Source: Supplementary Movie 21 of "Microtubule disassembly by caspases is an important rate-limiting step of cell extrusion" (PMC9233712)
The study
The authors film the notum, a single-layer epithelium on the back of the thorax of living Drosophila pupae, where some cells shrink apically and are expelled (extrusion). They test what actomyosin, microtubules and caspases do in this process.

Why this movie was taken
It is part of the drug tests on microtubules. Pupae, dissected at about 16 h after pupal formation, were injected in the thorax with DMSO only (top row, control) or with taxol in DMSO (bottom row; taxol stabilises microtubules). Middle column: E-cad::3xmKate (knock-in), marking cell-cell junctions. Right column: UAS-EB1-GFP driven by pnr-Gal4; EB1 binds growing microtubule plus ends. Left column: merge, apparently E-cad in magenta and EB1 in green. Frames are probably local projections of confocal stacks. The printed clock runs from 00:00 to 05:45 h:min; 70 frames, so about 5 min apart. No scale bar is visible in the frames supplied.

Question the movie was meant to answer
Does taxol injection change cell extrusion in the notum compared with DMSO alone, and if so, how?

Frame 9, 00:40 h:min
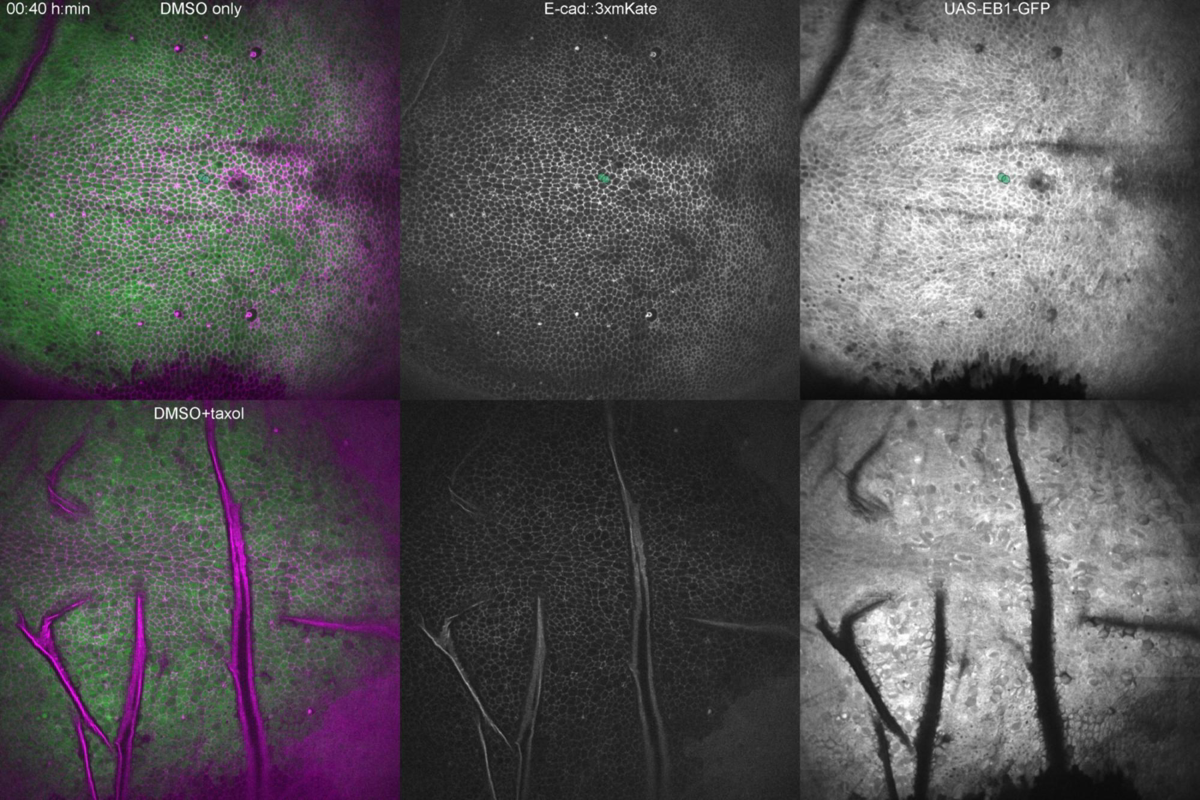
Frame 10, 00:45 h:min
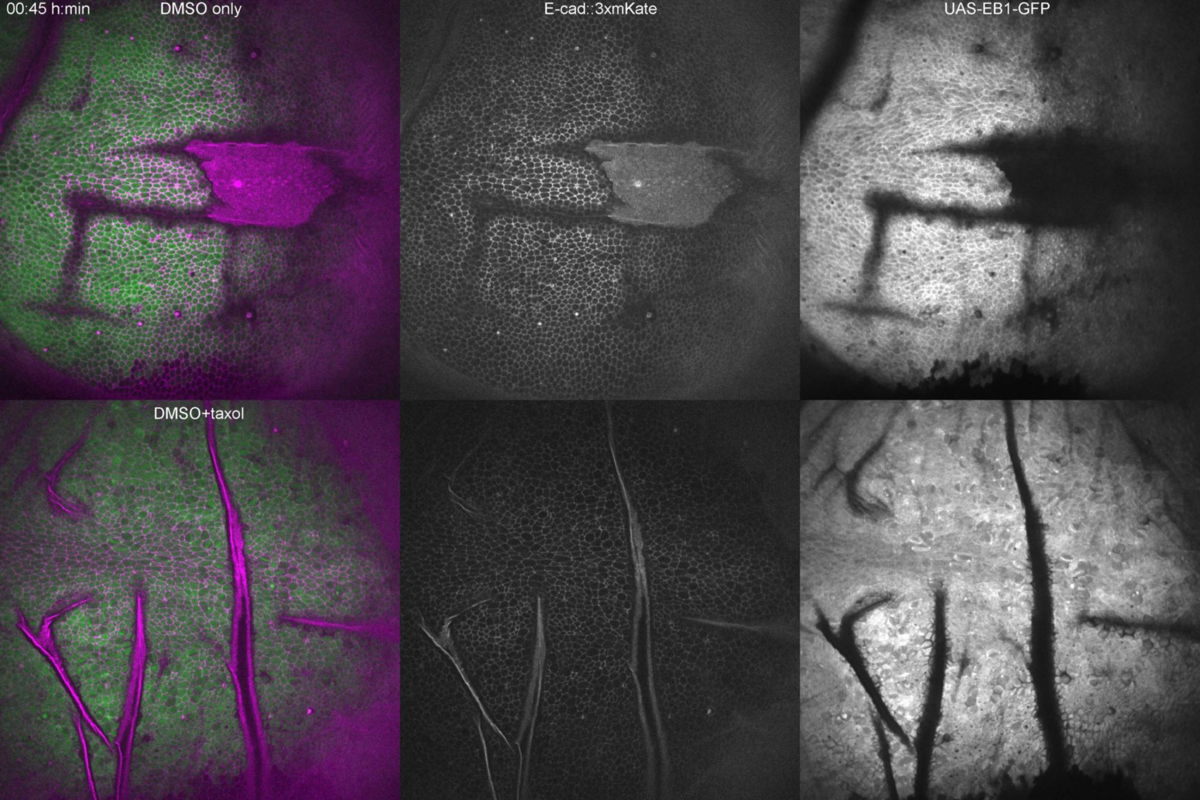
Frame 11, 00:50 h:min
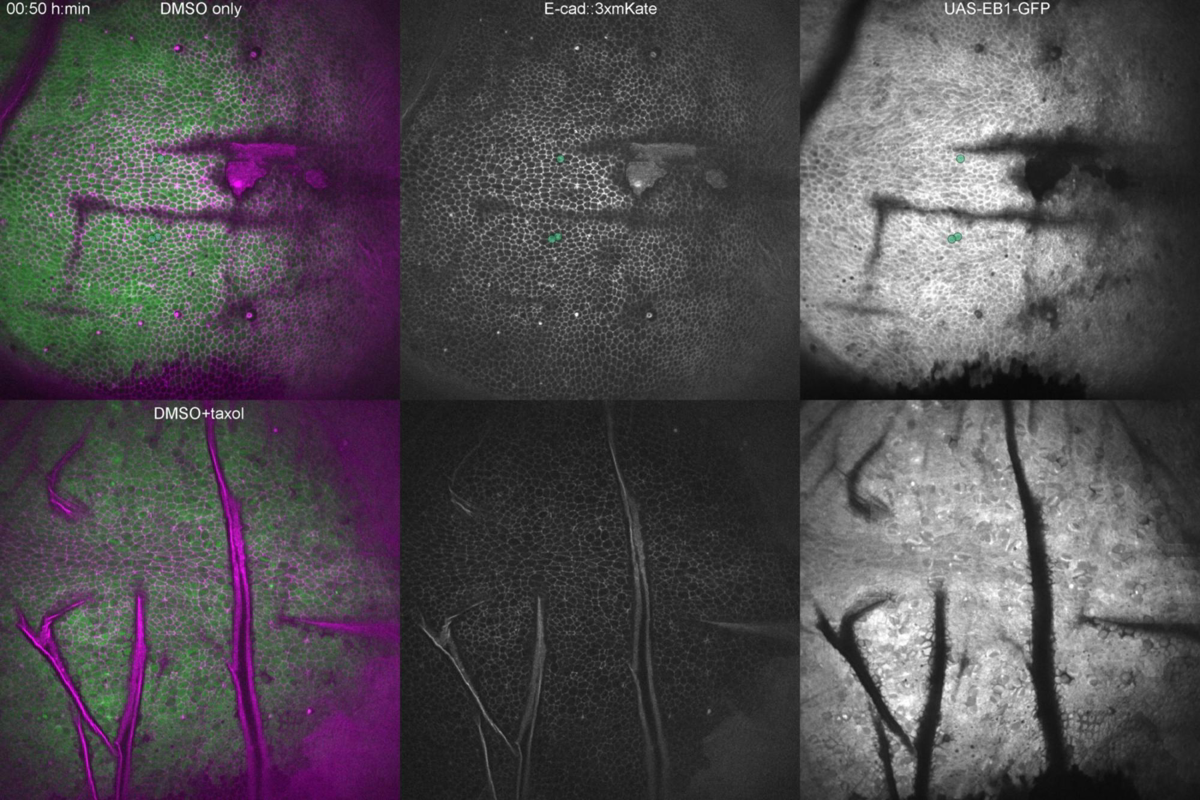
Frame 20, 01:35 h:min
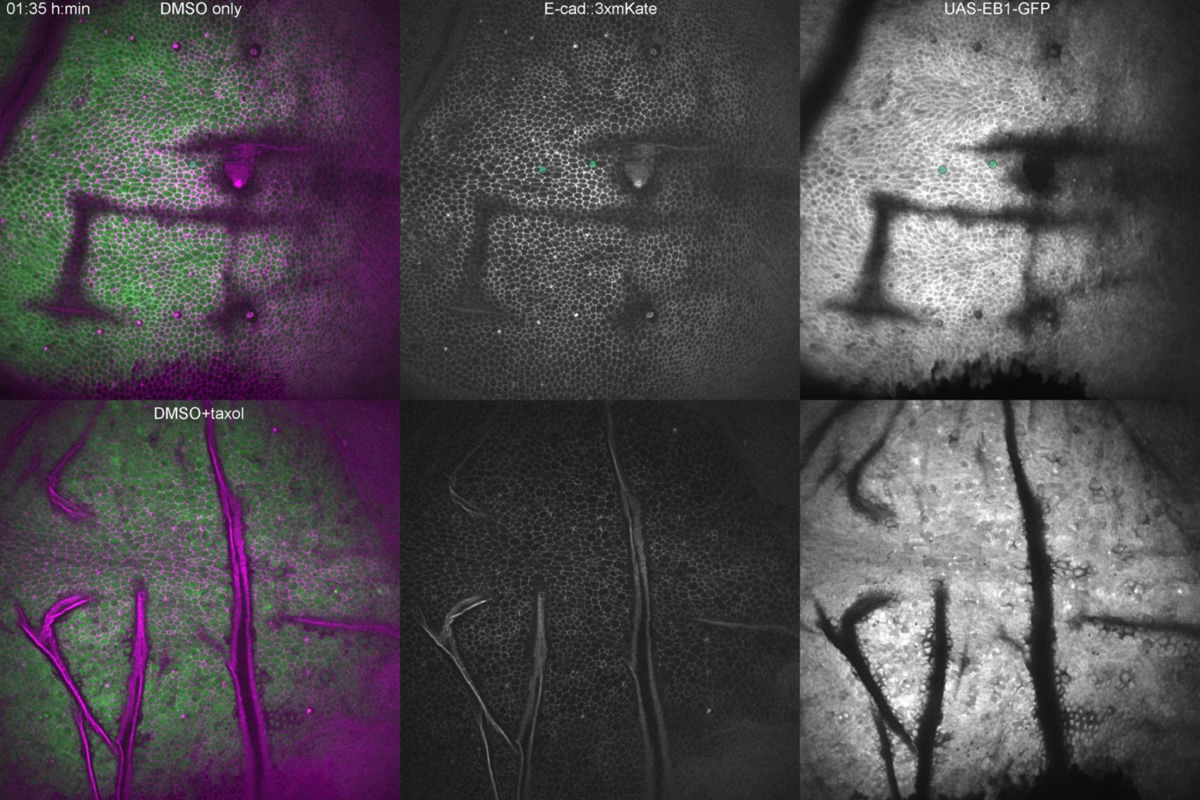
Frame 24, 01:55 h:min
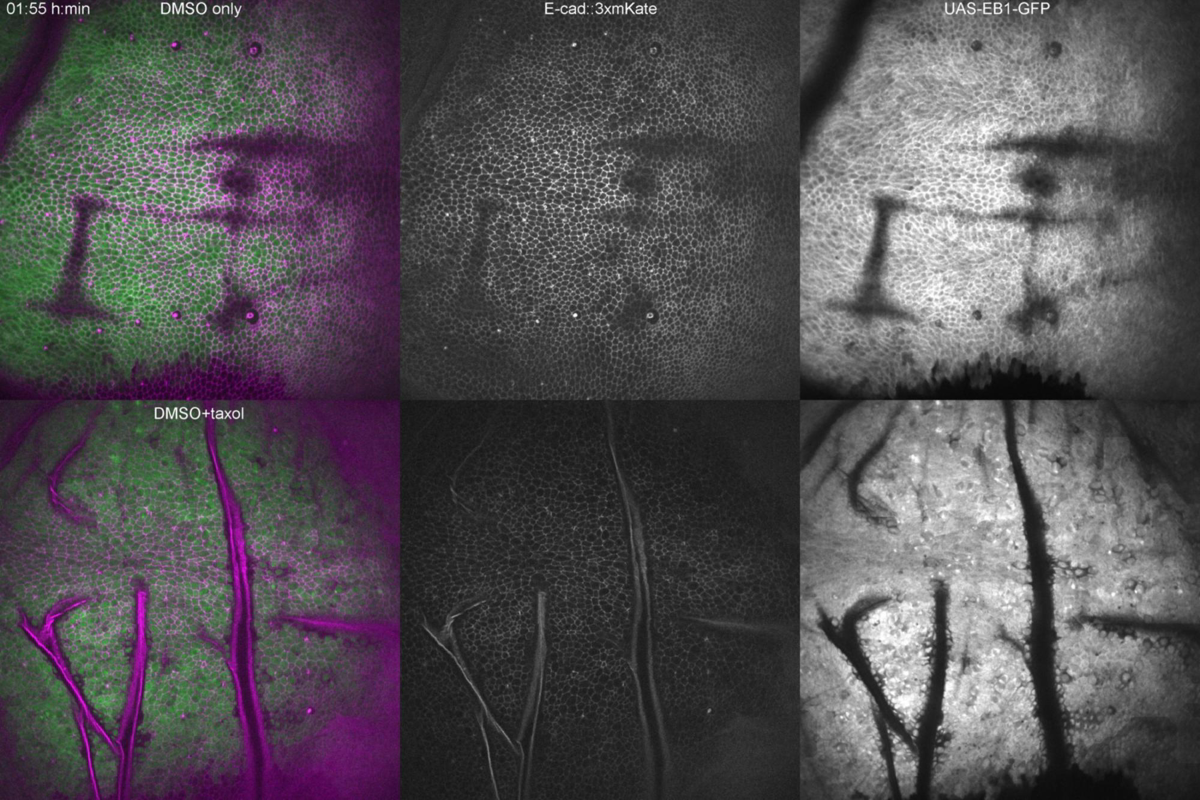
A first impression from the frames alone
The control-taxol difference in extrusion lies almost entirely in the first 95 minutes. Seen: by the tags counted in my notes, the control has 12 and taxol 2 up to 01:35, and then 16 versus 13 from 01:40 to 05:45. The overall 28 versus 15 therefore hides an early gap followed by near parity. Inference: taxol might delay apical collapse instead of preventing it. Cells whose microtubules resist shrinkage may complete late, or may recover as the drug is diluted. Alternatively, the control may have had an early burst unrelated to microtubules, for example from injection stress or a small age difference. The EB1 clumps persist late under taxol, which argues against the drug simply washing out. One pupa per treatment and tags made by the authors limit this, and the split point was chosen after seeing the data.

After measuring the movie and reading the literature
Early taxol gap fits slower extrusion already reported
In one drug-treated fly pupa 2 of 15 marked cell expulsions fall in the first 95 minutes, against 12 of 28 in one control pupa, but the marks are incomplete, the change over time is not statistically established, and the slower expulsion already reported in the paper could produce it.

Two tests that matter most could not be run: a replicate taxol pupa, and blind onset-to-closure timing of every cell. What follows concerns the authors' tags in one pupa per treatment.

Cells of the fly notum leave the sheet by shrinking their apex until it closes, and the authors marked closures with green dots. The first reader's counts are exact: 12 of 28 control dots and 2 of 15 taxol dots fall in the first 95 minutes, then 16 against 13. The early difference alone gives p = 0.013. Allowing for a split chosen after looking gives p = 0.24, and whole-distribution tests give 0.18 and 0.27. A change of ratio over time is not established.

The dots are not a census. Control dots occupy an 80-pixel-wide part of the field, taxol dots 221 pixels. Outside the control box four cells clearly shrank away without a dot, one of them inside the apparently quiet stretch. In taxol, three undotted cells shrank strongly by frame 18; two leave persistent bright spots and could be bristle-lineage cells, so these stay ambiguous. An automatic search showed no early taxol deficit, 14 candidates against 12, but only 1 of 38 taxol candidates matched a dot, so it cannot decide the matter.

The proposed biology, delay and not prevention, is the paper's own conclusion. It reports that taxol did not block extrusion but lengthened it more than threefold; the rebuttal gives about 30 against 150 minutes. Dots mark the end, so slower closure should thin the early dots. Shifting control dots by 50-60 minutes predicts 0-2 early dots, and 2 were seen. The later fit is poor: 19-21 predicted, 13 seen, with 8-10 predicted and 2 seen in frames 21-30. A 120-minute shift fits worse, and no shift at all is also compatible. The lag is therefore the likeliest main cause, at about 45%, and remains an inference.

Recovery from the drug has no support. A pupa-to-pupa offset remains open: in the colcemid movie, where microtubules are removed, the drug pupa also starts late (1 against 6 in 20 frames), though the Spastin movie starts evenly, 13 against 13.

The tag pattern is real, its meaning is unproven, and the best available account is already published. Nothing beyond the timing of tags in one pair of pupae is left as new.

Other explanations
1. Sampling noise with a constant ratio and a post-hoc split (about 25%): for, scan p = 0.24, KS p = 0.18, one pupa per arm; against, early 12 vs 2, p = 0.013. Test needed: replicate pupae, not available.
2. Tagging or visibility bias (about 15% as the main cause): for, four untagged control constrictions, three possible early untagged taxol ones, no early deficit in the automatic candidates, dim taxol junctions; against, the taxol candidates are ambiguous and the detector fails its positive control in taxol. Test needed: blind complete annotation, not done.
3. Control burst, age or pupa-to-pupa offset (about 13%): for, in Movie 18 the pupa given the opposite kind of drug also starts late, 1 vs 6; against, Movie 17 arms start equally, 13 vs 13, and nothing records exact ages here. Test needed: age alignment, not possible.
4. Recovery as taxol dilutes (about 2%): no supporting measurement. EB1 bright clumps persist late by eye; the authors describe tissue collapse at 6-8 h. Taxol level was not measured.

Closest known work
PMC9233712 (source; opened): same experiment, reports that taxol slows but does not block extrusion. Left over: only the timing of tags in one pupa per arm, with no established change in ratio. PMC10323232 (DeXtrusion, same laboratory; passages opened): cumulative extrusions over developmental time in the notum and a colcemid test movie; no taxol comparison in the passages read. PMC10569601 (C. elegans polar body; search abstract only, not opened): microtubules oppose membrane ingression; different process.

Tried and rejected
Automatic untagged-extrusion rate: rejected, recall 14/28 control and 3/15 taxol, many false candidates at folds; its output (131 control endings per 10 frames 9,13,18,13,16,28,34; taxol 334: 15,73,54,47,48,53,44) shows neither the control's early burst nor a taxol deficit in frames 11-20, which counts against the finding only weakly. Late taxol tags (frames 64, 66) as early-constricted, stalled cells: not the same cells, tracking puts them 17-19 px apart in both directions. Fixed lag as a full account: fits the early count, not the later bins. Taxol replication in another movie: none exists.

